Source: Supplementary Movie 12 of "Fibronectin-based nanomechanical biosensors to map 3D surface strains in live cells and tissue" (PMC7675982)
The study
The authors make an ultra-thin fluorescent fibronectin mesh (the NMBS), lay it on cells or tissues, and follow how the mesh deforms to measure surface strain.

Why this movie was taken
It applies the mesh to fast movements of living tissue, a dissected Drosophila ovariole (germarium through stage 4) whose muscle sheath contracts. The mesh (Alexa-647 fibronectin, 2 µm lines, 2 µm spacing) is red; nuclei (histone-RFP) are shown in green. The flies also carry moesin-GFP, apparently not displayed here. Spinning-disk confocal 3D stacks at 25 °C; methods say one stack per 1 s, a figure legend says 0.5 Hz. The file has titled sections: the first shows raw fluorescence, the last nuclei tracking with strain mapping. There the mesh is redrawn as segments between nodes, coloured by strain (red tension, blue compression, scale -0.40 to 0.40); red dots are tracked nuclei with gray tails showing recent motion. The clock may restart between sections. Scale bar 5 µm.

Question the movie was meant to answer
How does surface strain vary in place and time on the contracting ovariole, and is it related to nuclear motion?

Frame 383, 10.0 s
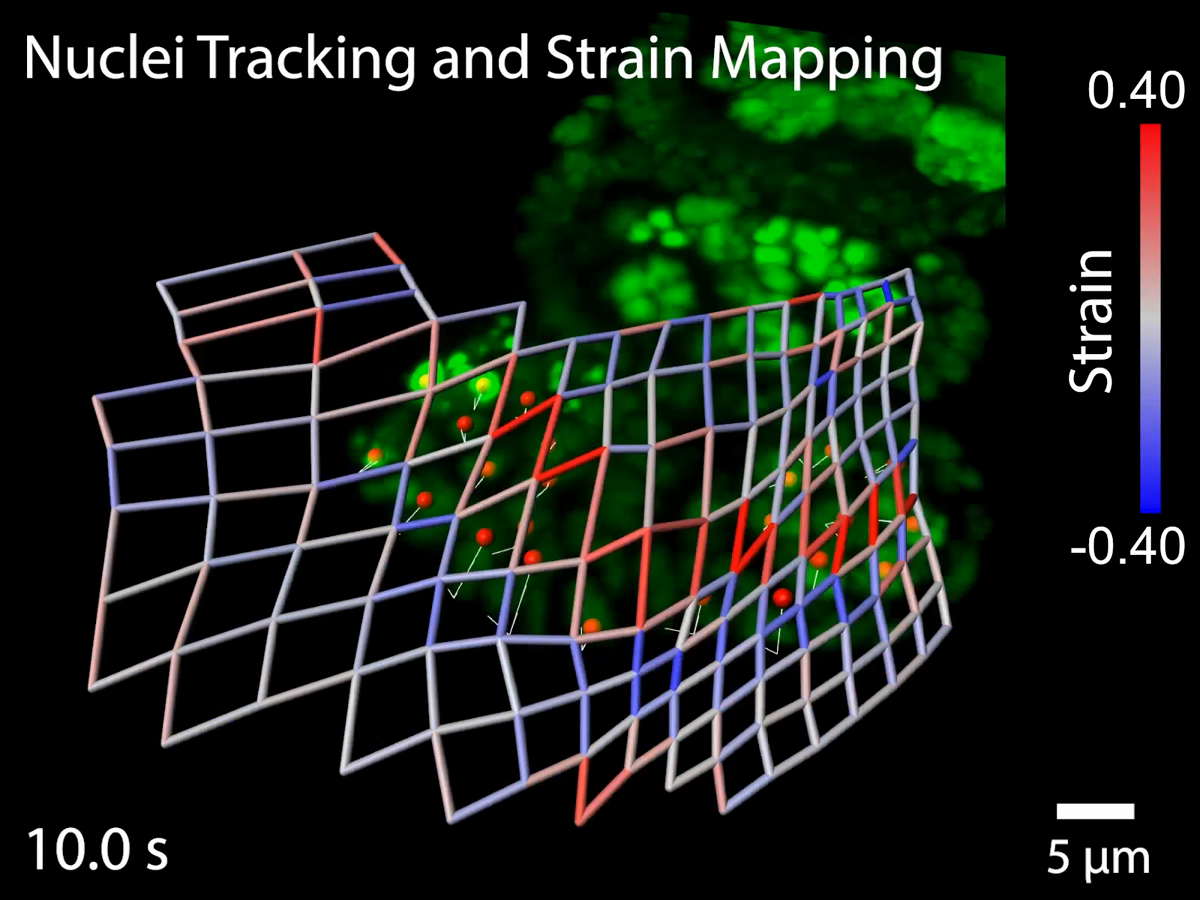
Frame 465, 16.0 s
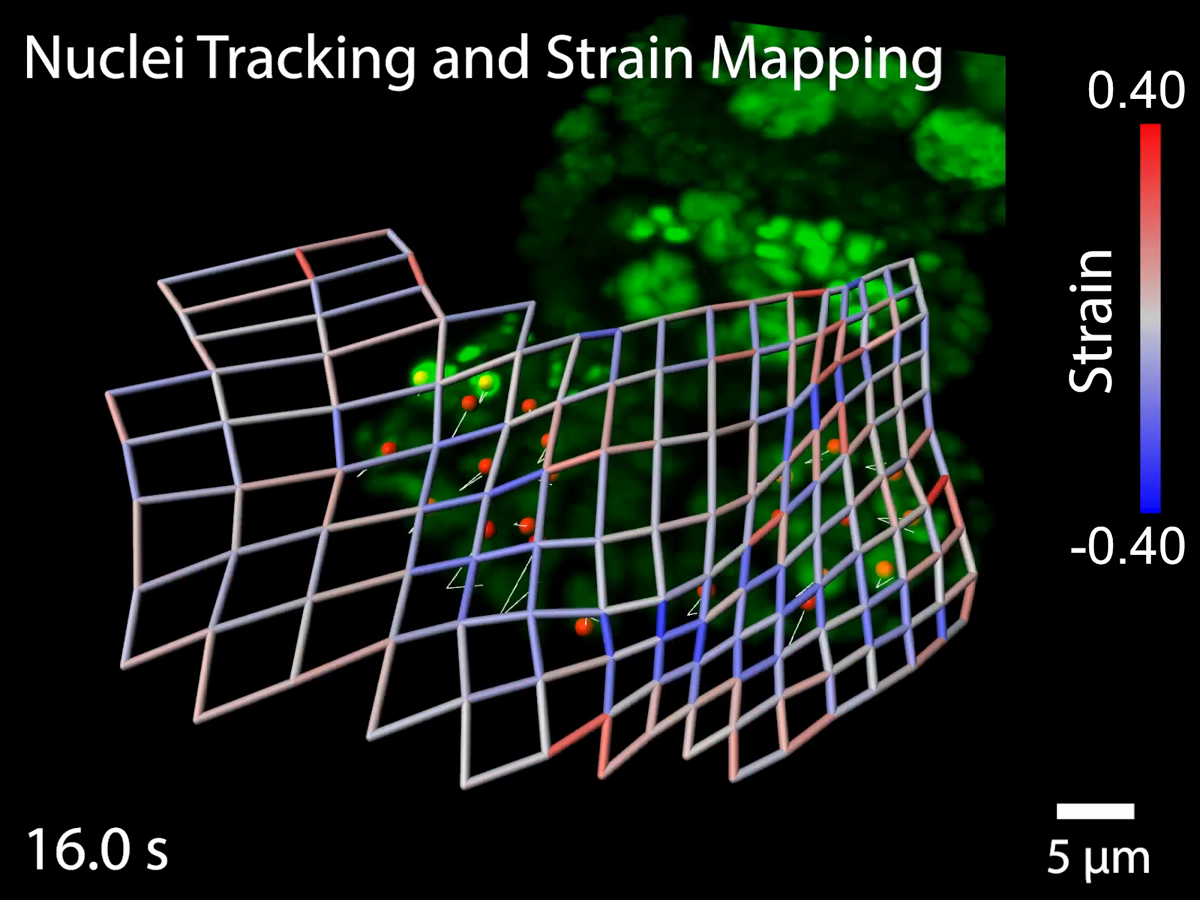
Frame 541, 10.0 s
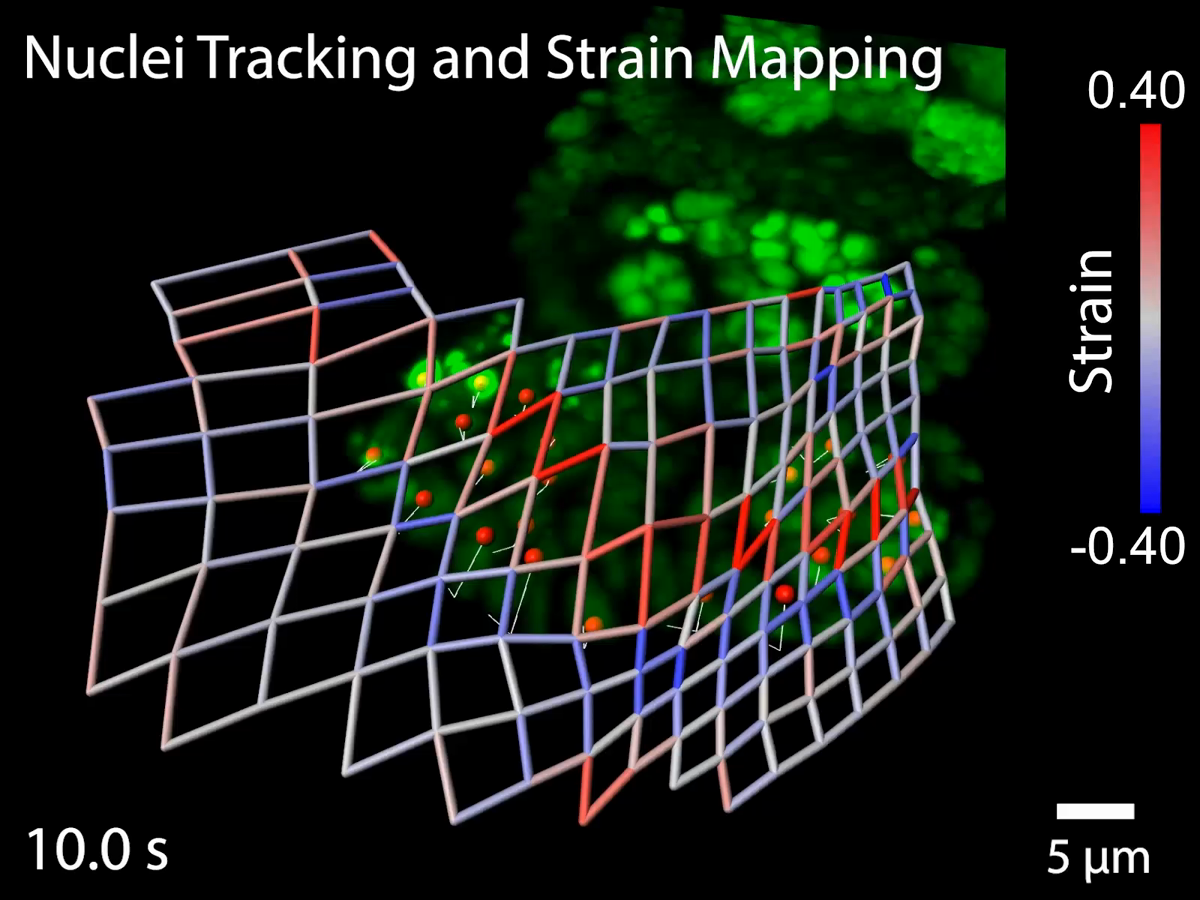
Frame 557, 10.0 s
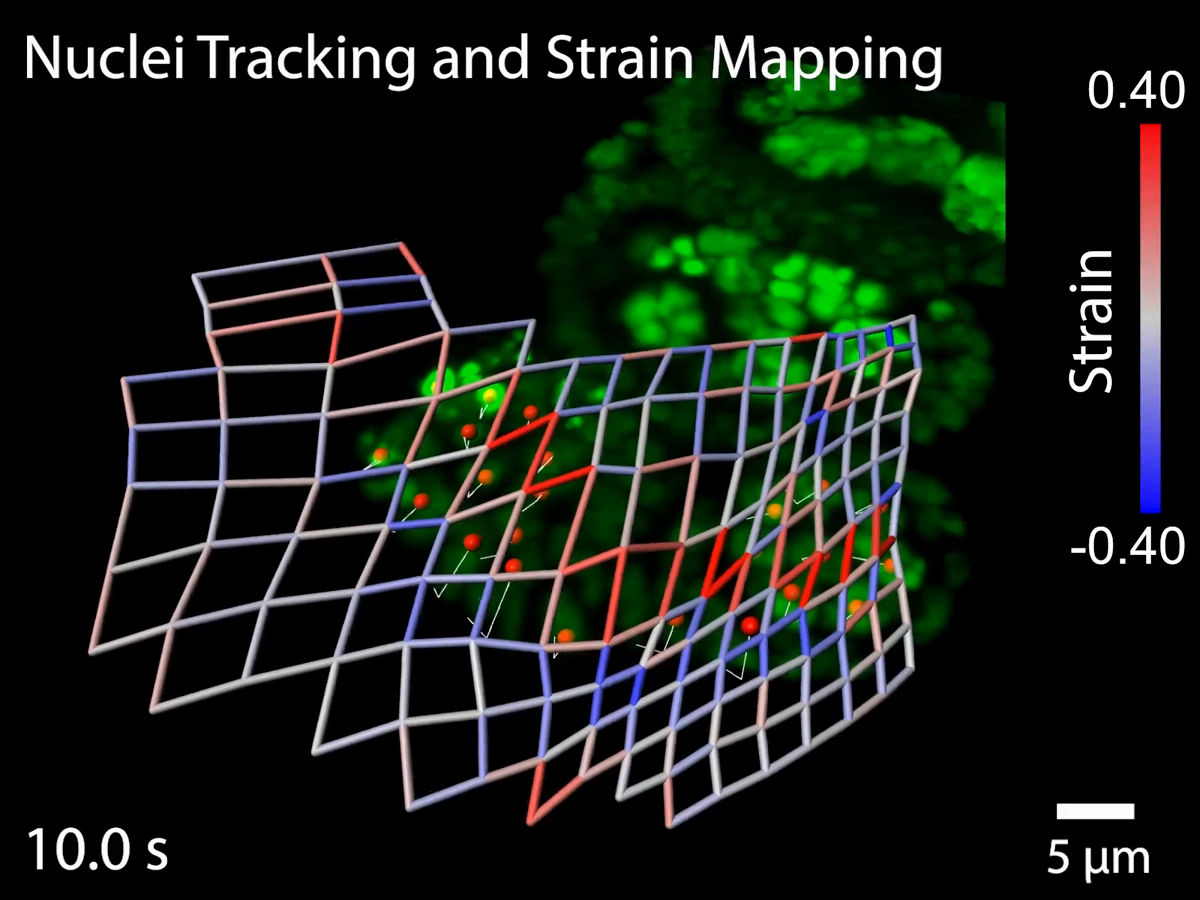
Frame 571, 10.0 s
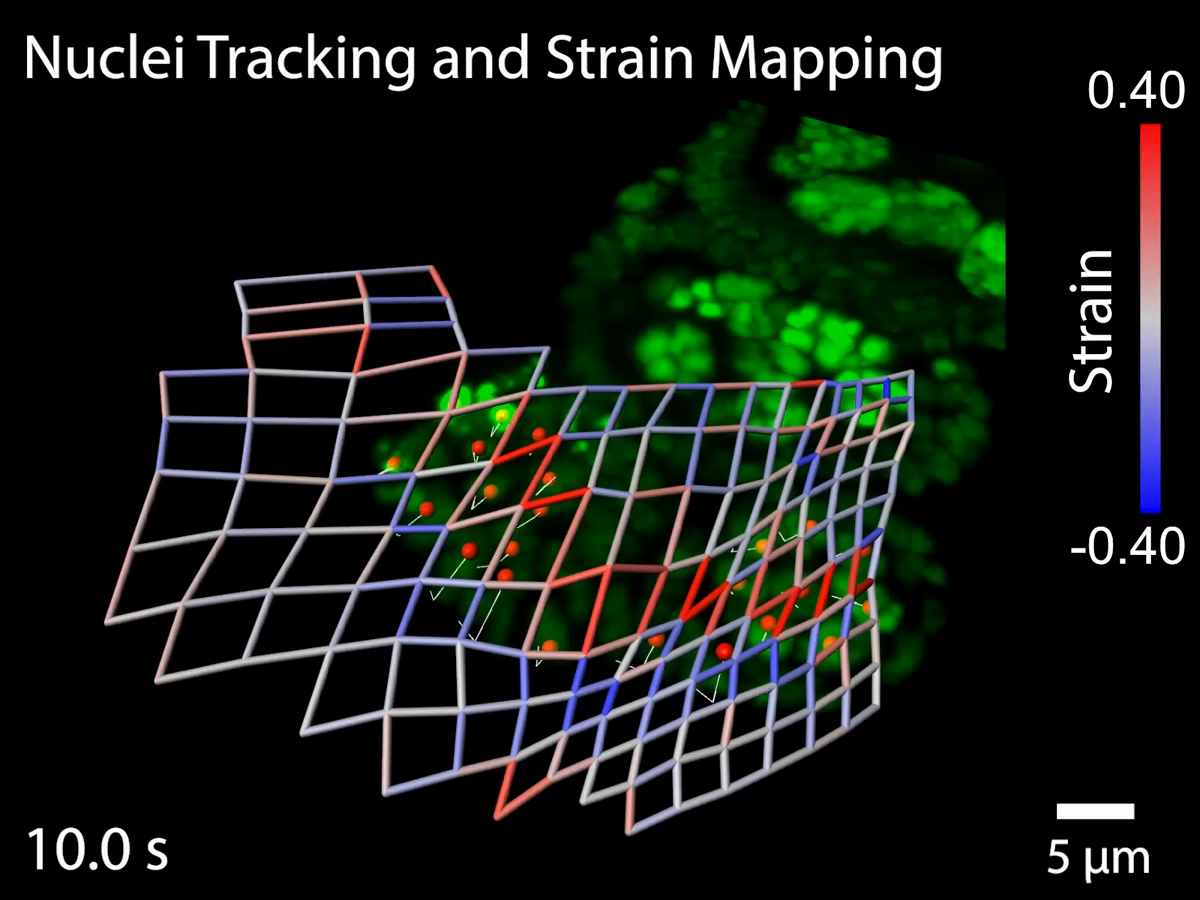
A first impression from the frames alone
Similar nuclear positions carry very different surface strain, and the mesh margin moves on its own timing. Frames: tracked small nuclei lie at similar places at 10.0 s and 16.0 s. A strong tension band crosses both domes at 10.0 s, but strain is mild at 16.0 s. The outer margin lies roughly 2 µm farther in at 16.0 s. It is out at 4.0, 10.0 and 14.0 s, when tension is strong, and in at 12.0, 16.0 and 18.0 s. Inference: surface strain is not a function of nuclear position. It may depend on tissue displacement relative to a margin that is loaded separately, by mesh slip, viscoelastic lag, or another piece of contracting sheath or a neighbouring ovariole under the mesh. Three 'out' times sampled every 2 s are few, and the margin bounds the strained segments, so part of the correlation is geometric.

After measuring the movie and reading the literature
Mesh edge and egg tip move out of step
In one twitching fly ovariole, strain bands appear on the mesh when one part of it has shifted and the part beside it has not, so nuclei can sit in much the same place with or without strain; whether the mismatch is real or made by slice-by-slice imaging is not settled.

What could not be settled comes first. Whether the mismatch described here is biology or acquisition needs node depth along the optical axis and the time of each slice; neither could be had. My nearest check, depth along the opening view, went against a scanning artefact, and a lag test supports one only if one time point is dropped afterwards.

A dissected fly ovariole twitches, and a fibronectin mesh laid over it moves along. The authors colour the mesh by strain and say that strain peaks go with nuclear motion. The first reader noticed that small nuclei look similarly placed at 10 and 16 s although only 10 s shows a strong tension band, and that the outer margin differs.

In projection the core holds for one ovariole. With a fixed camera, ten matched nuclei moved a median 12 px between 10 and 16 s, seven of them 14 px or less, while the mesh over them moved 27 px and the margin tips 37 px. Three matches moved further and may be wrong. Nuclear depth was not measured, so the first reader's refutation test stays open.

The rule 'margin out means tension' is incomplete: at two of the five 'out' times, 6 and 8 s, the dome is out as well and no broad band forms. Margin minus dome orders the maps better: +23 to +30 px at the three tension times, -10 px at the compression time, near zero at 16 and 18 s. That is largely geometry, since strain is a gradient of displacement. My colour count did not single out 10 s, so that band rests on the images and Fig. 5g.

At four of eight times the sheet is split into a shifted and an unshifted part, and the boundaries share nearly one 3D direction (within 15 degrees). A slow optical scan of a twitching tissue would do this, and 0.2 µm steps with several channels per second make one plausible; so would a real wave along an anatomical axis. I put the scan at about 45% and real unequal timing at 40%. Isolated ovarioles are known to contract independently and irregularly (PMC1526757). Movie 13 edges also seem out of step, which fits either, and it has no nuclei.

The paper plots two strips with different timing (Fig. 5i), not strain against nuclear displacement; Supplementary Fig. 8, cited for that correlation, shows no nuclei, and Fig. 5i appears one sample early. The useful outcome is a caution. Stacks with slice times, or fast single-plane recording, would decide.

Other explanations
1. Real unequal timing: dome and surroundings (or a neighbouring ovariole or sheath piece) move at different moments, or a wave crosses the sheet. About 40%. For: isolated ovarioles contract independently and irregularly, with circular muscle only (PMC1526757); a shared front direction may be an anatomical axis; edges are out of step in Movie 13. Against: near all-or-none changes between 2 s samples; no muscle channel shown.
2. Mesh slip, or mesh not touching tissue off the domes. About 10%. For: mesh moved more than the nuclei beneath (27.5 against 11.9 px, 10 nuclei). Against: upper rows coincide at 10 and 16 s. Nuclei lie deeper and the view is oblique, so equal places are not compared.
3. Viscoelastic lag. About 5%. Against: the margin moves in, out and in again over 10-16 s.
4. Node mis-assignment or view change. Unlikely for the main pattern: fixed camera, smooth displacement fields, same bands over the raw mesh. Nine to eighteen nodes per time stayed unmatched.

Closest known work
PMC7675982 (source, opened): same data; reports strain-nuclei correlation and regional strain timing (Fig. 5i). Left as new: similar projected nuclear positions with different strain, and strain sign following margin-minus-dome displacement, in one ovariole. PMC1526757 (nearest other paper, opened at passages): isolated ovarioles contract spontaneously and independently, 12.5 ± 6.4 per minute, circular muscle only; it makes unequal timing unsurprising but has no surface strain or nuclei. PMC4428079 (not opened, listing only): motion artefacts in cardiac microscopy, the same general problem in another tissue.

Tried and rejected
First graph-walk node matching gave many conflicts; replaced by local propagation. Affine structure-from-motion was degenerate; a perspective fit reached 0.32 px median residual with an assumed 1086 px focal length (2200 px fits nearly as well), so 3D directions are approximate. Depth along the frame-1 view ordered the boundaries poorly. Fitting mesh holes to Fig. 5f to find the optical axis gave flat costs and residuals near 45 px: uninformative. The lag test fails unless 4 s is dropped. The earlier verdict 'artefact' was withdrawn because its deciding test was not possible. Five paper searches found no report of this pattern other than the source.

